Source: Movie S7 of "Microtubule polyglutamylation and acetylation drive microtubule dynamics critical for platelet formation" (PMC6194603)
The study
Megakaryocytes make platelets by extending long, thin processes called proplatelets. Because megakaryocytes are hard to work with, the authors use D723H cells, Chinese hamster ovary (CHO) cells expressing a partially activated mutant of the platelet integrin αIIbβ3. They spread these cells on its ligand, fibrinogen, and examine their shape and microtubules, to test how far they can stand in for megakaryocytes.

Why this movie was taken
It is part of the basic description of the cell model. It shows one barbell-like structure derived from a D723H cell. Cells were transfected overnight with GFP-EB3, which marks the growing (plus) ends of microtubules, then spread on fibrinogen for 16 h. No drug or knockdown is described for this movie. Single panel, greyscale, GFP-EB3 only; high-speed wide-field fluorescence, each frame a maximum projection of 5 planes, one frame per second for 1 min. The printed clock runs from 00:00:00 to 00:00:59 (h:min:s). Scale bar 5 µm (visible in the first frame).

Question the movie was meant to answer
What does the GFP-EB3 signal do within this structure over one minute, and where?

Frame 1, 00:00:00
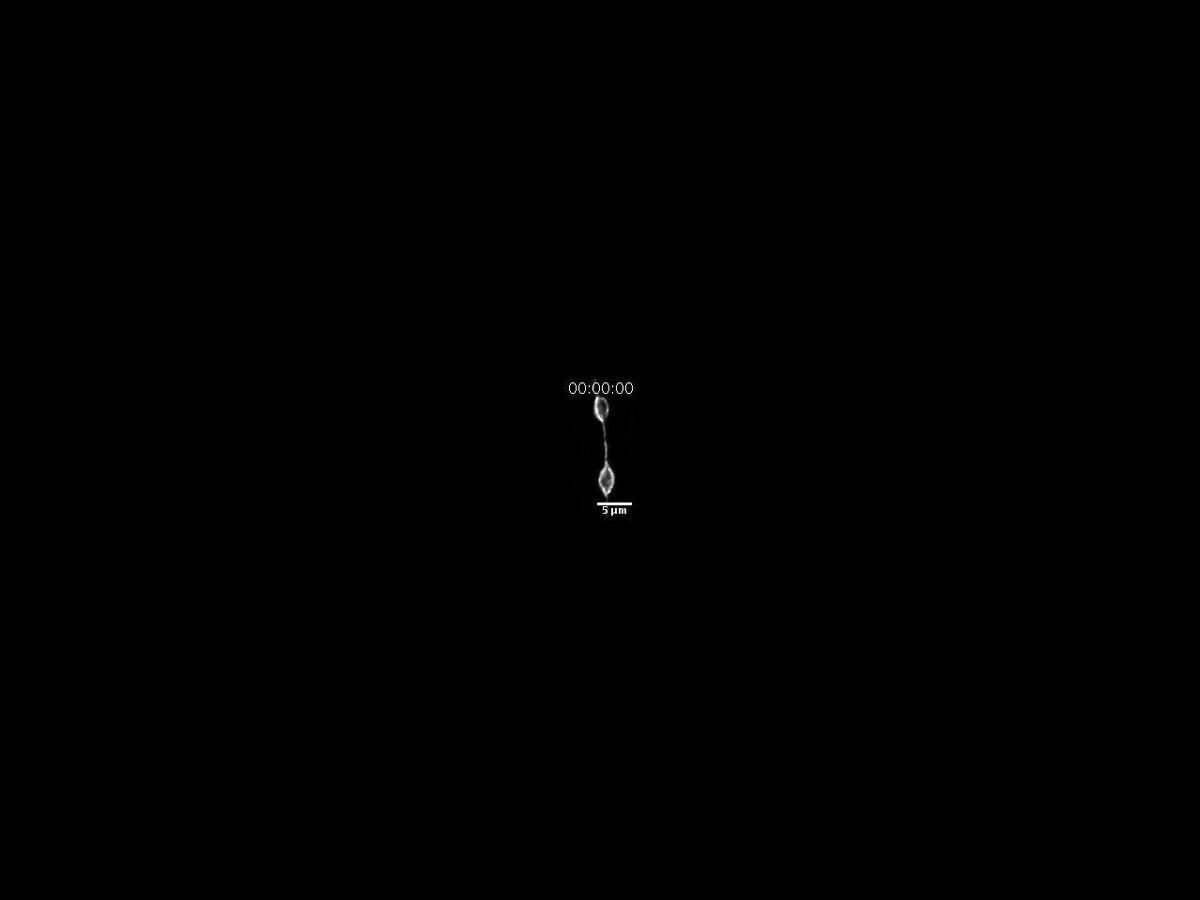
This barbell is D723H cytoplasm shaped into two swellings joined by a thin shaft, and it resembles the barbell proplatelets that megakaryocytes shed. In those, microtubules run as a bundle along the shaft and bend around each swelling as a peripheral coil, which in platelets matures into the marginal band that supports the disc shape. EB3 binds the GTP-tubulin-like cap of a growing microtubule and falls off as the lattice behind it matures, so moving GFP-EB3 comets would report where polymerisation continues and which way plus ends point. The experiment asks whether this small structure still has growing microtubules.

At the start, the barbell already has this architecture. GFP-EB3 lines the edge of both swellings, each about 2 µm wide and 3.5–4.5 µm long, and continues faintly through the roughly 6 µm shaft, as expected if microtubules loop around each end and run between them. Brighter stretches along the rims, notably one side of the upper swelling and the far tip of the lower one, may be clustered growing ends or simply thicker bundles, since overexpressed EB3 also binds the lattice weakly. The dimmer interior is probably largely soluble EB3. Faint EB3 continues beyond the lower swelling as a tail, and also beyond the upper one to the edge of view, so the barbell may be part of a longer process rather than a free fragment. Growth and direction cannot be judged from one frame.

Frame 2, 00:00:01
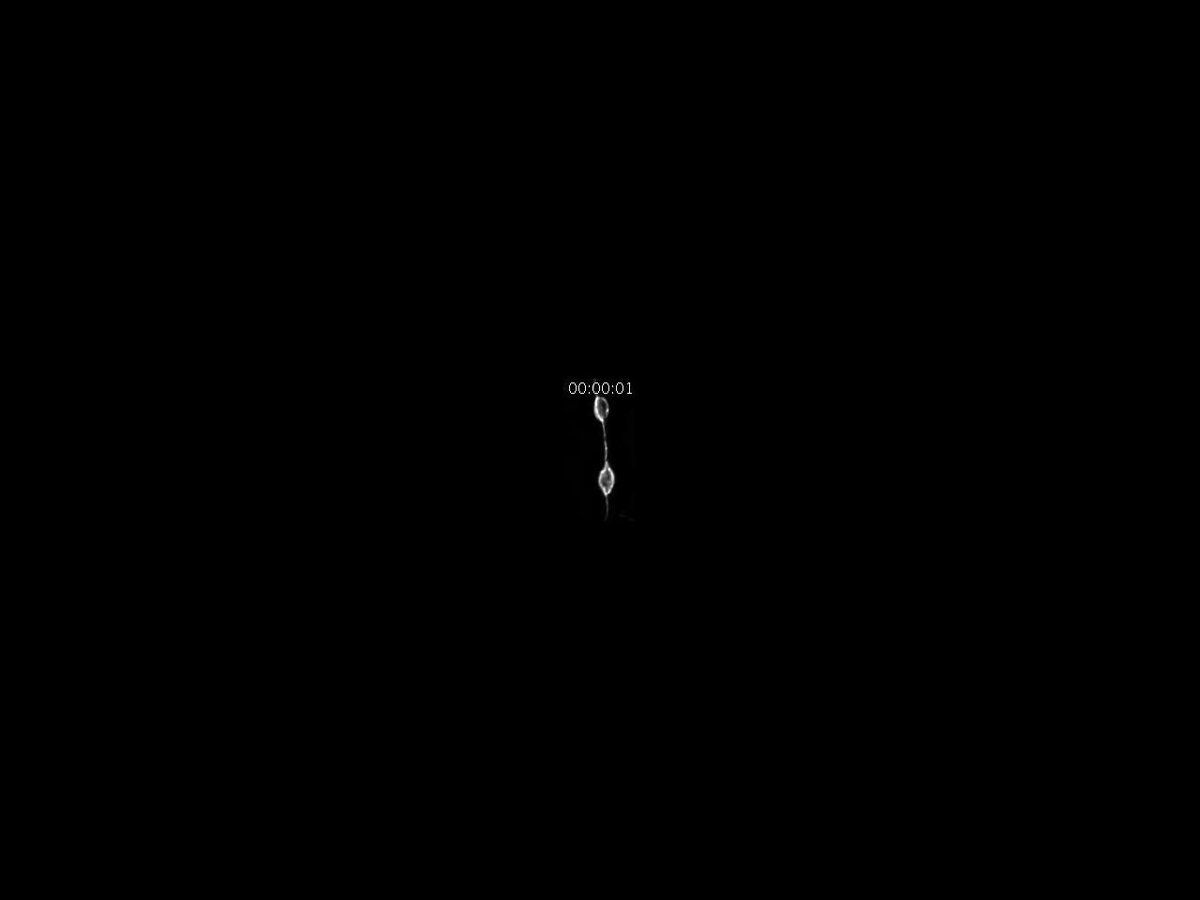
The rims and shaft show the first hints of EB3 turnover, while the barbell's shape holds. GFP-EB3 has become slightly more concentrated at both shoulders of the lower swelling, where the shaft joins it. Small foci also stand out midway along the shaft and on the thinner side of the upper rim. EB3 stays on a growing end for only seconds, so local redistribution this fast would fit caps growing along the coils and shaft. Yet microtubules in other cells grow roughly 0.1–0.3 µm per second, close to the optical resolution, so one step cannot separate a moving comet from flicker or show its direction.

The tail beyond the lower swelling is a real process at least 3.5 µm long, and it runs out of view, so its end cannot be seen. It did not grow in this second: the scale bar had been covering it. Its faint EB3 suggests that it carries few microtubules, and it leaves open whether the barbell is fully detached.

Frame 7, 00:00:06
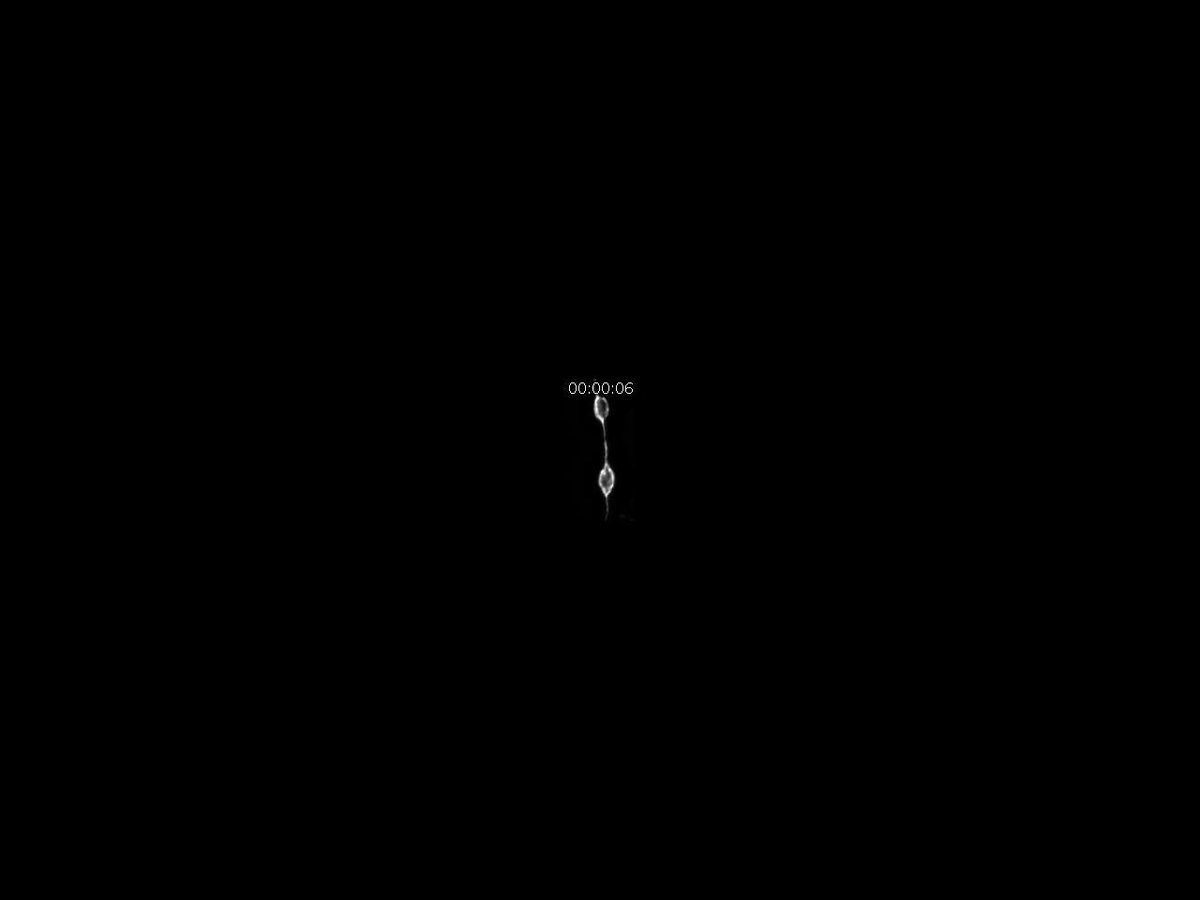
EB3 is redistributing along a microtubule scaffold that itself stays put: over five seconds both swellings and the shaft keep their shape, so any polymerisation is running within the existing coils and bundle rather than extending the barbell. The clearest change is in the lower swelling, where a compact EB3 focus gathers just inside one shoulder, near the shaft entrance. This could be a cap growing where shaft microtubules splay into the coil, but no path leads to it that would show direction. The beaded pattern in the shaft also shifts and smooths, and EB3 strengthens partway along the tail, hinting at growing ends there too.

The focus on the thin side of the upper rim stays in place and only dims slightly. That weakens my suggestion of a growing cap there; a microtubule overlap or lattice-bound EB3 is likelier. The opposite side remains strongly labelled throughout, probably because more microtubules are bundled there.

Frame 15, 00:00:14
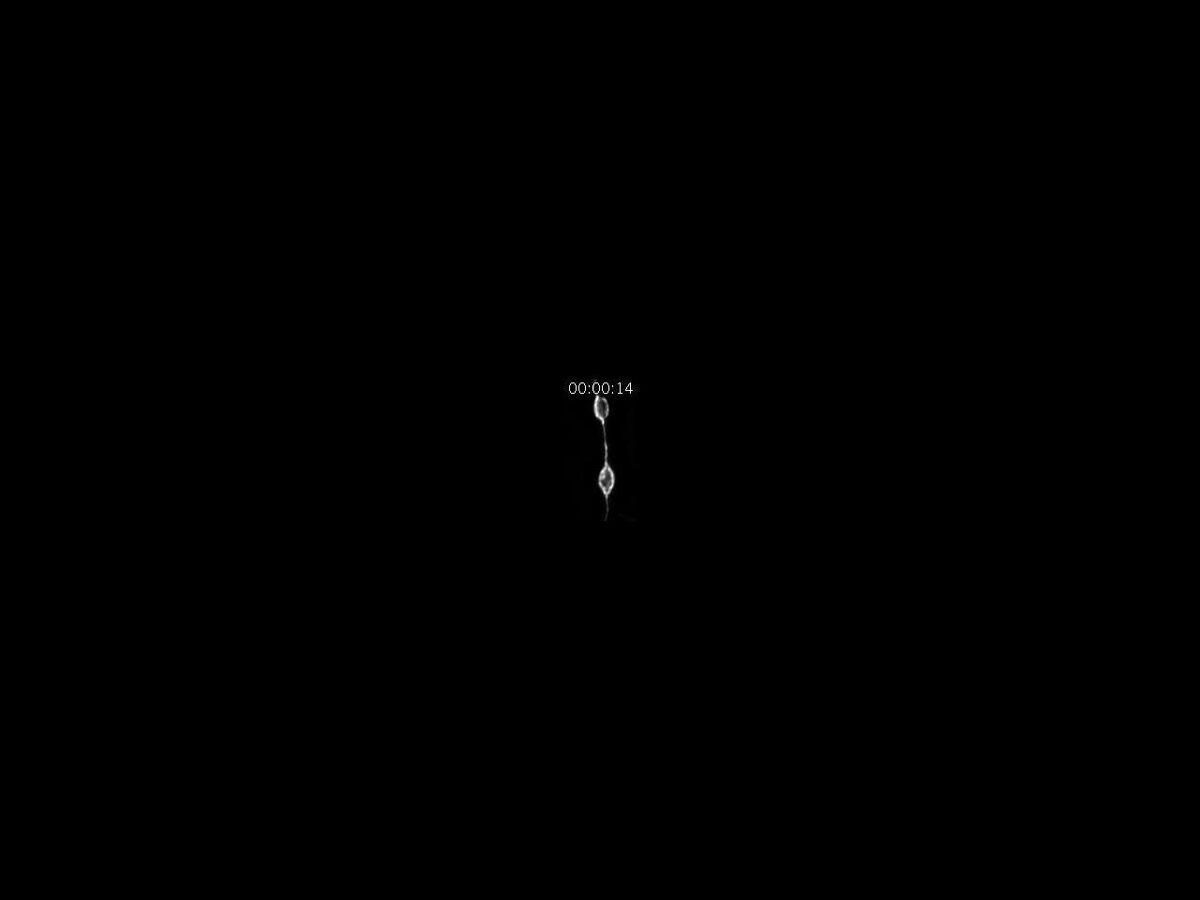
A growing microtubule end probably advances inside the lower swelling. The compact EB3 focus near the shaft entrance can now be followed: it moves away from the shaft, just inside the rim on the same side, covering roughly 0.5–0.7 µm in eight seconds, and begins to blur at the end. This supplies the path missing earlier and suggests a plus end pointing into the swelling. Its speed, about 0.07 µm per second, lies in the lower half of the range reported for microtubule growth in platelets (0.04–0.2 µm per second; PMC11285727), although sliding of a whole microtubule could also carry its cap along.

In the upper swelling, an EB3 focus appears from 9 s on the thick side of the rim, near the shaft, and persists with only a slight shift toward the shaft. Growing ends may sit in this bundle, but their direction is unresolved. The mid-shaft focus stays nearly in place, so it may be lattice-bound EB3 or overlapping microtubules. At the lower swelling's far tip, EB3 reaches about 0.3 µm farther into the base of the tail at 9–13 s, possibly from ends growing that way, but this is close to the resolution limit. The swellings and shaft keep their shape, so polymerisation is still turning over the interior without visibly extending them.

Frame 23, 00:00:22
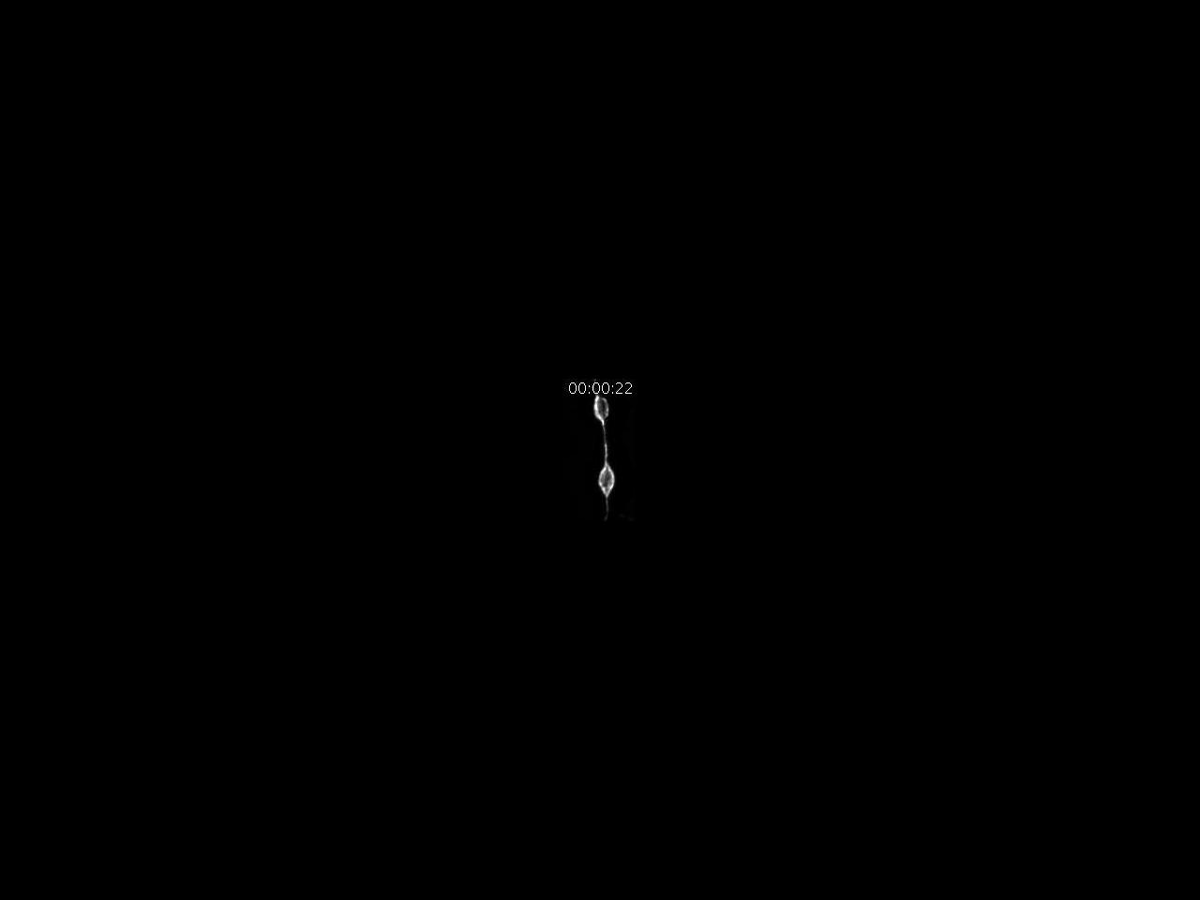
The probable growing end keeps advancing through the lower swelling, away from the shaft. The EB3 focus I was following blurs and dims but stays on the same line at the same speed, about 0.07 µm per second, until about 20 s, roughly 1 µm from where it started; by 22 s it is barely above its surroundings. A shrinking cap, an end that stops, or one that leaves the focal range would explain the fading. Other foci appear in the half nearer the tail: one inside the opposite rim at 17–19 s, and one on the original side at 19–21 s that is faint by 22 s. The latter is already present while the travelling focus is still visible about 0.6 µm away, so it is probably a separate end or overlap.

In the upper swelling, a second focus brightens in place near the middle of the thick rim from about 17 s while the shaft end stays labelled, without a comet I can trace. At the neck, the end of the bright stretch creeps into the shaft by a pixel-scale step, too little to read. The mid-shaft focus also creeps perhaps 0.3 µm toward that swelling, near the resolution limit, so its polarity remains open. The swellings and shaft keep their outline, so this turnover still produces no net elongation between them; the tail's end lies out of view.

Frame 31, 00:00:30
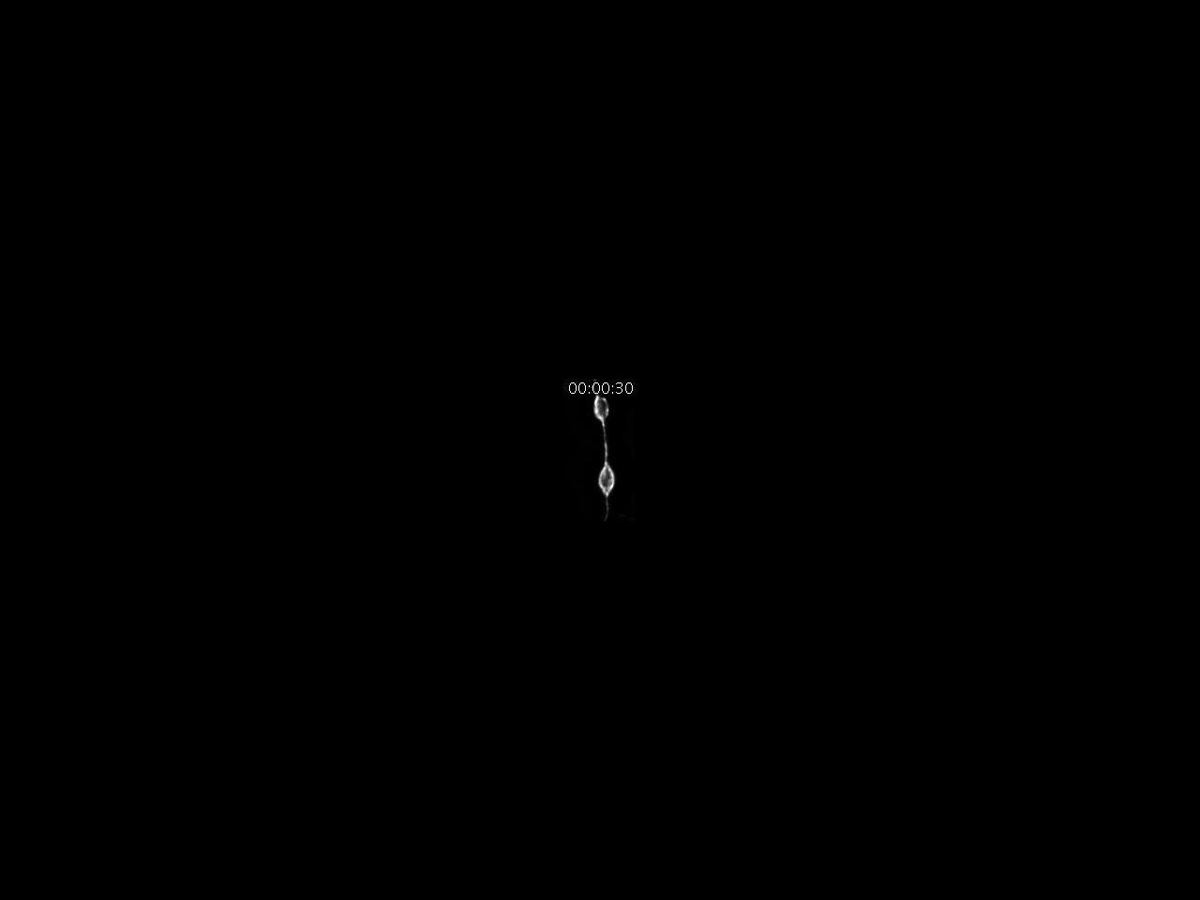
Short-lived EB3 accumulation continues in both coils, but no end makes a clear run this time. In the lower swelling, a compact focus regains strength at 23 s on the rim, in the half nearer the tail and at the spot labelled a few seconds earlier, is brightest at 24–26 s, and fades by about 30 s after edging perhaps 0.3 µm back toward the shaft. A cap on a slow or paused end would explain it, as would an overlap; the end that travelled through the interior may have joined this rim, but the gap is too wide to prove it.

In the upper swelling, the neck where the thick rim enters the shaft dims after about 27 s, while a bead just inside the shaft stays labelled. Since about 10 s the outer end of this bright stretch has crept roughly 0.4 µm into the shaft. At about 0.02 µm per second that is slower than reported platelet microtubule growth (PMC11285727), so bundle sliding or a shifting overlap is at least as likely. The shaft-side focus on the thin rim stays put, favouring overlaps or lattice binding, whereas a new focus brightens near its far pole at 28–30 s.

The mid-shaft signal does not continue its creep toward the upper swelling, so that shift is better read as fluctuation along a standing bundle. A brief focus also appears in the tail near its base at 24–27 s. The swellings and shaft keep their length.

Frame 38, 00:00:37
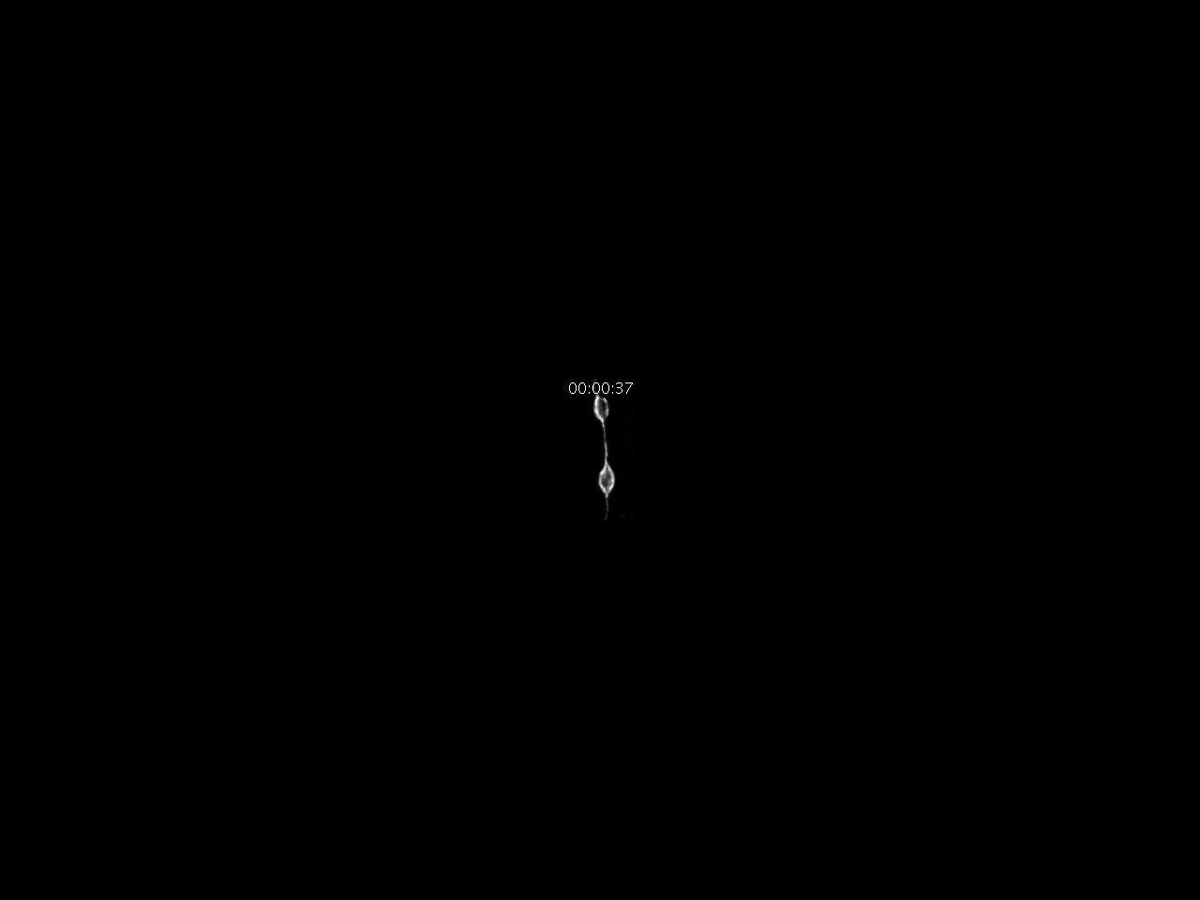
EB3 begins to move out of the lower swelling into the shaft. A compact focus appears at about 30 s where the two rims converge and creeps roughly 0.3 µm into the shaft by 37 s, about 0.04 µm per second. A slowly growing plus end pointing toward the other swelling would explain this, as would a sliding microtubule or a moving overlap. In the same swelling, EB3 strengthens along the shoulder beside the shaft at 35–37 s, perhaps an end entering the coil like the earlier one, without a path to prove it. At the opposite tip a small focus edges about 0.3 µm to the base of the tail, so some ends may grow that way too.

In the upper swelling, the neck that had dimmed regains EB3 at 33–34 s, and by 37 s the label runs in a smoother band from the thick rim into the shaft. Growing ends passing through would explain this, as would overlapping microtubules shifting within the bundle; the direction stays unresolved. On the thin rim, the shaft-side focus persists in place, favouring lattice-bound EB3 or overlaps, but the far-pole focus brightens to a peak around 34–36 s, shifting perhaps 0.2–0.3 µm toward the shaft, so that one may carry a growing end. The swellings and shaft hold their shape.

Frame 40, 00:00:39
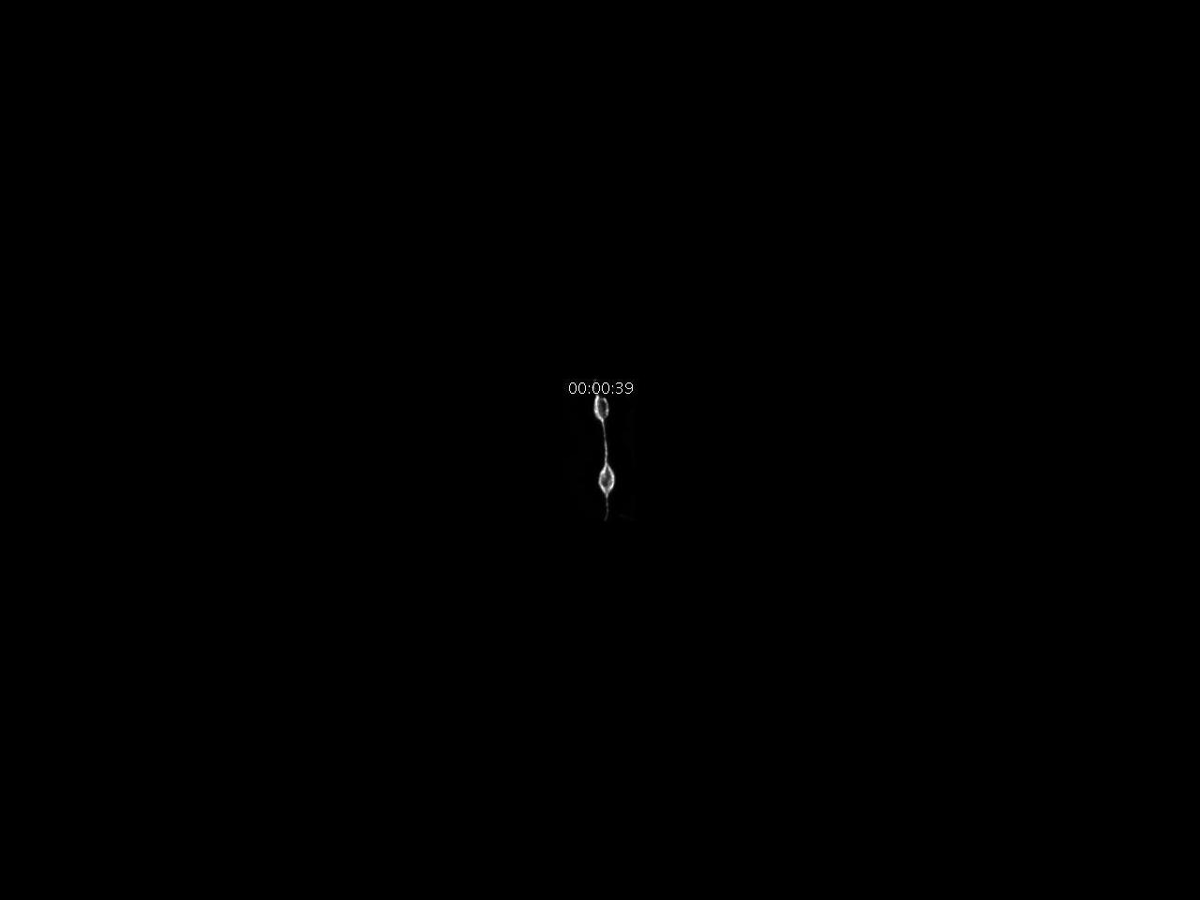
EB3 keeps redistributing where the shaft bundle meets each coil, but these two seconds reveal no new growing end that I can follow. In the upper swelling, the smooth band that ran from the thick rim into the shaft breaks up: the first stretch of shaft dims, while a compact focus remains at the neck at 39 s. A cap leaving or being lost from the shaft would explain this, but so would fluctuation in a bundle whose neck has repeatedly brightened and dimmed. It does not establish growth toward the swelling.

In the lower swelling, the focus that left its shaft end is now weaker and slightly farther along the shaft, so its outward creep probably continues. The shoulder that had strengthened stays labelled, and by 39 s its EB3 lies slightly more to the inside of the rim. This is the region where the interior focus of 6–20 s began, so the site may repeatedly admit growing ends, although the shift is too small to show a path. The focus at the tail's base weakens; the tail's end is out of view, so extension there cannot be judged.

